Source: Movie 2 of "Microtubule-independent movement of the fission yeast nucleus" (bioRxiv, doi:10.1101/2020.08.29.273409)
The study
The authors film living fission yeast (Schizosaccharomyces pombe) growing in interphase, and use drugs and mutants to ask what microtubules, actin cables and other components contribute to the position and movement of the nucleus.

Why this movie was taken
It tests the role of actin cables. All cells are for3Δ, lacking the formin For3, which nucleates actin cables. Left column (+DMSO): solvent control. Right column (+MBC): a drug that depolymerizes microtubules, added 15 min before filming. Two example cells per condition, chosen as growing at one tip only; neighbouring cells may be partly visible. The single marker, CRIB-3mCitrine, binds active Cdc42 and labels growing tips, and the septum in division; it also labels the nucleus (an artefact, used here to track it). Signal appears dark on a light background. Maximum projections of 9 planes, 0.6 µm apart, registered; 25°C. Frames are 5 min apart; longest sequence 210 min, and sequences vary in length. No clock or scale bar is visible in the supplied frames.

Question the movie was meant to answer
In cells lacking For3, does the nucleus change position as the cell grows, and does this differ between DMSO and MBC?

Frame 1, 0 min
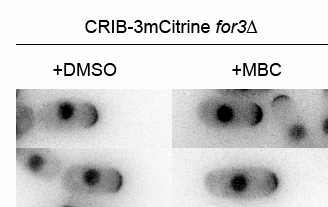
Each fission yeast cell is a walled rod that lengthens only at its tips, where active Cdc42 directs secretion and wall building. These cells grow at one tip, so the cell's midpoint shifts steadily toward that tip, and the nucleus must advance at about half the rate of tip extension to stay central. From other work, interphase microtubule bundles attached to the nuclear envelope push against the cell ends and centre the nucleus, which matters because its position helps set the division plane. Actin cables, nucleated by For3 at tips, are tracks for myosin V cargo and could also exert force on the nucleus. Here all cells lack For3, and MBC should also have removed microtubules, though neither filament is labelled. The test is whether the nucleus still follows growth without either system.

At the start, all four cells are polarised in interphase: CRIB marks a cap of active Cdc42 at one tip, with none evident at the other and no septum, so polarity persists without For3 and, in the MBC cells, after drug treatment. The nucleus lies near mid-cell in the DMSO cells and near the middle, perhaps slightly toward the non-growing end, in the MBC cells. Movement cannot yet be judged.

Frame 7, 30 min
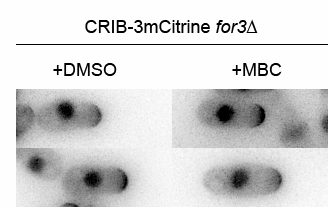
All four cells keep extending slowly at the same single tip, so secretion and wall building there continue without For3, and in the MBC cells probably without microtubules too. The CRIB cap stays at that tip; its varying strength probably reflects fluctuating Cdc42 activity. Each tip advances by only a fraction of a nuclear diameter, so a centred nucleus would need to move by just half that small distance. The nucleus of the lower DMSO cell shifts slightly toward the growing tip, while that of the upper DMSO cell and both MBC nuclei show little or no clear net advance. These differences are close to frame-to-frame jitter, so the two conditions cannot yet be separated.

In the MBC panel, a neighbouring cell loses its tip CRIB cap while its nuclear signal becomes diffuse from about 15 min. Mitotic entry could explain this, since Cdc42 activity is known to leave tips then, but drift out of focus is possible.

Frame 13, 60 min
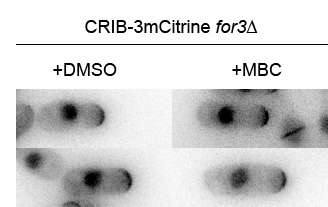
All four cells keep lengthening at the same single tip, at a similar pace with or without MBC, each by about a quarter of a nuclear diameter, with CRIB still marking active Cdc42 there. The nucleus of the upper DMSO cell ends slightly closer to the growing tip, but mostly through a step in the last frame after wandering back and forth. The lower DMSO nucleus and the lower MBC nucleus show no net advance, and the upper MBC nucleus moves barely at all. The DMSO nuclei seem to wobble more, as expected if microtubules are pushing on them, but two cells per condition cannot establish this.

The neighbour in the MBC panel builds a septum: a faint CRIB band appears across it by about 40–45 min and then sharpens. This supports the earlier reading of mitotic entry over focus drift. Septation without For3 fits other work showing that a different formin, Cdc12, builds the division ring; whether its chromosomes segregated normally in MBC cannot be seen.

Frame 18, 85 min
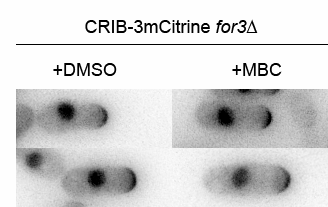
In the DMSO cells, with microtubules presumably intact, the nucleus now moves in steps. In the lower cell it holds still until 70 min, then jumps by about a quarter of its diameter toward the growing tip by 75 min and stays there, a move similar to the tip's advance over the whole interval. The upper DMSO nucleus drops back by 65 min and stays further from the tip, so its forward step at 60 min was a brief excursion, not lasting progress. Uneven pushing by microtubule bundles could produce both moves, although the lower jump coincides with neighbouring cells shifting past, so a disturbance of that cell is not excluded.

In MBC, the lower cell extends by about a fifth of a nuclear diameter, as fast as the DMSO cells, while the upper tip slows to about a tenth; neither nucleus moves beyond the noise. The lower cell shows best that growth continues while its nucleus stays behind, which fits a loss of microtubule pushing, though two cells remain weak evidence.

CRIB caps persist at every growing tip. The septating MBC neighbour fades abruptly at 75–80 min together with another nearby cell, suggesting that they moved or left focus, so cell separation cannot be inferred.

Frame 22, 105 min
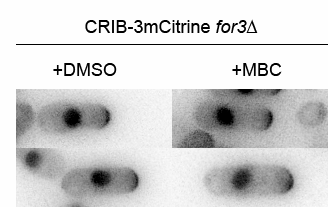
The DMSO nuclei are again displaced in bouts, as expected if microtubule bundles push on them unevenly. In the upper cell the nucleus jumps more than a third of its diameter toward the growing tip by 90 min, slips back over the next 10 min, then moves forward again by 105 min, ending nearer the cell's long axis. It moves further than its slowly extending tip, so this is partly catch-up or another excursion. The lower DMSO nucleus stays almost still until 95 min, then advances about a sixth of its diameter by 105 min and looks slightly stretched along the cell. Pushing or pulling forces could stretch it, but the lower MBC nucleus is also somewhat elongated, obliquely, so microtubules need not be the cause.

In MBC, the upper nucleus holds its place without comparable wobble, but its tip barely extends, so little movement was needed. The lower cell is more informative: its tip advances by about a seventh of a nuclear diameter while its nucleus makes only a small early shift, near the noise. CRIB caps persist at all four tips, so polarity continues while nuclear mobility differs. Without For3, some forward movement remains when microtubules are presumably present.

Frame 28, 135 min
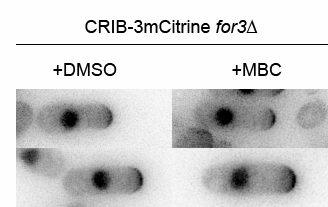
All four cells still extend at the same tip, by roughly an eighth to a quarter of a nuclear diameter, but no nucleus makes net forward progress. In the upper DMSO cell, the nucleus slips back about a sixth of its diameter, mostly between 110 and 120 min, then wobbles; its forward step at 105 min was therefore another excursion rather than catch-up. The lower DMSO nucleus drifts back slightly by 115 min and recovers by 130 min, and its stretch along the cell is gone. Changing microtubule forces could explain both, so the DMSO advance is intermittent at best.

Both MBC nuclei stay put or fall back slightly, near the noise. As growth adds length only ahead of them, they now lie about 0.6 diameter behind mid-cell, whereas the lower DMSO nucleus remains closer to centre and the upper one lags less. This fits weaker centring without microtubules.

CRIB nearly disappears from the upper DMSO tip at 110 min and is back by 115 min, then fluctuates again while the tip keeps extending. This is consistent with fluctuating Cdc42 activity.

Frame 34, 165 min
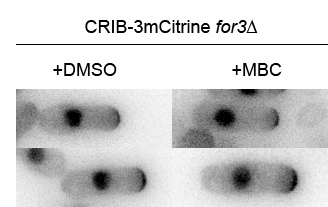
The upper DMSO cell now gives the clearest sign of nuclear following without For3. Its tip advances by about a third of a nuclear diameter or slightly more. Its nucleus moves forward by about a third of a diameter, mostly between 140 and 145 min, holds there until 160 min, then slips back nearly half that distance. The net gain is close to half the tip's advance, as centring requires, but earlier steps reversed, so this one may too. Such hold-and-shift motion fits changing pushes from microtubule bundles. The lower DMSO nucleus only wobbles, looking obliquely stretched at 145 min, with no net advance despite slow growth.

In MBC, the upper nucleus stays put as its tip extends by about a seventh of a diameter, increasing its lag behind mid-cell. The lower MBC cell can be followed only to 150 min, when its sequence ends and the last image is held. Until then its tip is still extending slowly and its nucleus creeps forward by about a tenth of a diameter, too little to show following; the stillness afterwards says nothing about arrest.

CRIB dims at the lower DMSO tip around 145 min and recovers, again consistent with fluctuating Cdc42 activity rather than lost polarity.

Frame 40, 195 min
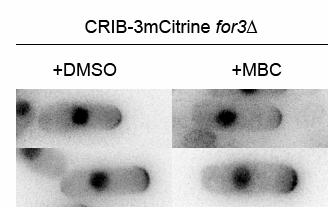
The upper DMSO nucleus returns to mid-cell without For3. It moves forward by about a quarter diameter by 175 min, slips back partway by 180–185 min, then advances again by 195 min. The net gain, about a third of a diameter, far exceeds its tip's slight extension, so this looks like catch-up, probably by microtubule pushing. The lower DMSO nucleus advances similarly by 180 min, drops back by 185 min, partly recovers at 190 min and drops back again by 195 min, ending slightly behind its start although the cell has lengthened by about a sixth of a nuclear diameter. Microtubules, if intact, therefore give noisy centring.

In the upper MBC cell, the tip extends by about an eighth of a diameter and the nucleus creeps forward by about a tenth. It therefore stays about as far behind mid-cell as before and does not recentre. Over the whole interval the lower MBC panel holds a single image and tells us nothing more.

A nucleus suddenly appears in the end of the upper DMSO cell's neighbour at 195 min, possibly a daughter nucleus delivered by anaphase, though the rest of that cell is out of view.

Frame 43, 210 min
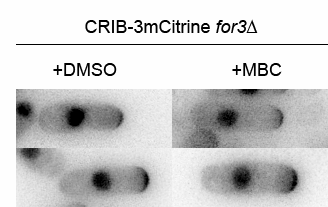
The DMSO nuclei make their last moves in opposite directions, as expected if microtubule pushing centres them noisily. The upper nucleus loses mid-cell again, dropping back by about a sixth of its diameter by 200 min and then wobbling, to end about a quarter diameter behind its start while its tip advances slightly; the "catch-up" at 195 min was thus temporary. The lower nucleus moves forward by about a seventh of a diameter by 200 min without clear tip growth, and its sequence ends there.

The upper MBC nucleus barely moves before its sequence ends at 205 min. Both MBC nuclei finish about half a diameter or more behind mid-cell, while the DMSO nuclei lag less despite wandering. Nuclear following therefore seems to persist without For3 and weaken when MBC is added, implicating microtubules, though two cells per condition remain weak evidence.

The upper DMSO cell's neighbour keeps the compact nucleus near its end, consistent with a daughter nucleus, but anaphase itself was not seen.

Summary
Fission yeast lengthen at tips where active Cdc42 directs secretion and wall building. In a cell growing at one end, a centred nucleus must therefore advance about half as far as the tip. All four for3Δ cells, chosen for monopolar growth, kept a CRIB-marked cap and extended at the same tip, so sustained polarity needed neither For3 nor, probably, the microtubules removed by MBC; other work also finds microtubules normally dispensable for maintaining polarity (PMC6080602). Over 200–210 min, each DMSO tip advanced about 1.4 nuclear diameters and each nucleus about 0.5–0.6 diameter. The nuclei moved in reversible bouts: the lower one stepped forward at 70–75 and 95–105 min, while the upper one repeatedly slipped back, as at 195–200 min. Uneven microtubule pushing probably drives this. In MBC, each tip advanced about one diameter, the lower cell's by 150 min, when its sequence ends. Both MBC nuclei moved only about 0.15 diameter and fell behind mid-cell. A neighbour in MBC built a septum from about 40–45 min.

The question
Yes. Without For3, the nucleus still advances as the cell grows in DMSO, but hardly moves in MBC. Over the whole sequences, both DMSO nuclei advance at about half the speed of their tips, as centring requires, and finish about 0.2–0.3 diameter behind mid-cell. The MBC nuclei (upper to 205 min, lower to 150 min) advance at a tenth of tip speed or less and finish about 0.5–0.6 diameter behind. Slower growth does not explain this: the lower MBC tip grows as fast as the DMSO tips. Nor does loss of microtubules alone: in the authors' companion movie, two wild-type cells in MBC move their nuclei at 0.4–0.5 of tip speed. So For3, probably through its actin cables, seems able to carry the nucleus forward without microtubules, while microtubules suffice without For3; the nucleus is left behind when both are missing. This rests on two cells per condition and unlabelled filaments, and does not show how cables would act on the nucleus.

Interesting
1. DMSO nuclei often slip back: their position changes three to four times more between frames than in MBC. Other work finds about threefold larger fluctuations with microtubules than after MBC (PMC10173738), so bundles pushing alternately from each side are a likely cause. The lower DMSO nucleus also looked briefly stretched at 105 and 145 min, but the lower MBC nucleus was often elongated too, so the stretching need not come from microtubules. The reversals are fairly certain; their cause is not. Co-imaging tubulin with a nuclear envelope marker, then cutting single bundles by laser, would test this.

2. An MBC-treated neighbour septated (septum clear at 60 min) where its nucleus had been. It may have divided without normal chromosome segregation, or residual microtubules may have built a spindle. Septation is certain; segregation is unknown. Tubulin and histone markers, with and without spindle checkpoint protein Mad2, would distinguish these.

3. CRIB dimmed and recovered within about 5–10 min at DMSO tips (upper cell at 110 min, lower cell at 145 min) without lasting loss of growth. Cdc42 activity may fluctuate faster than growth responds, though focus changes could contribute, so confidence is moderate. Faster imaging with a Cdc42 activator, exocyst marker and membrane reference would test it.

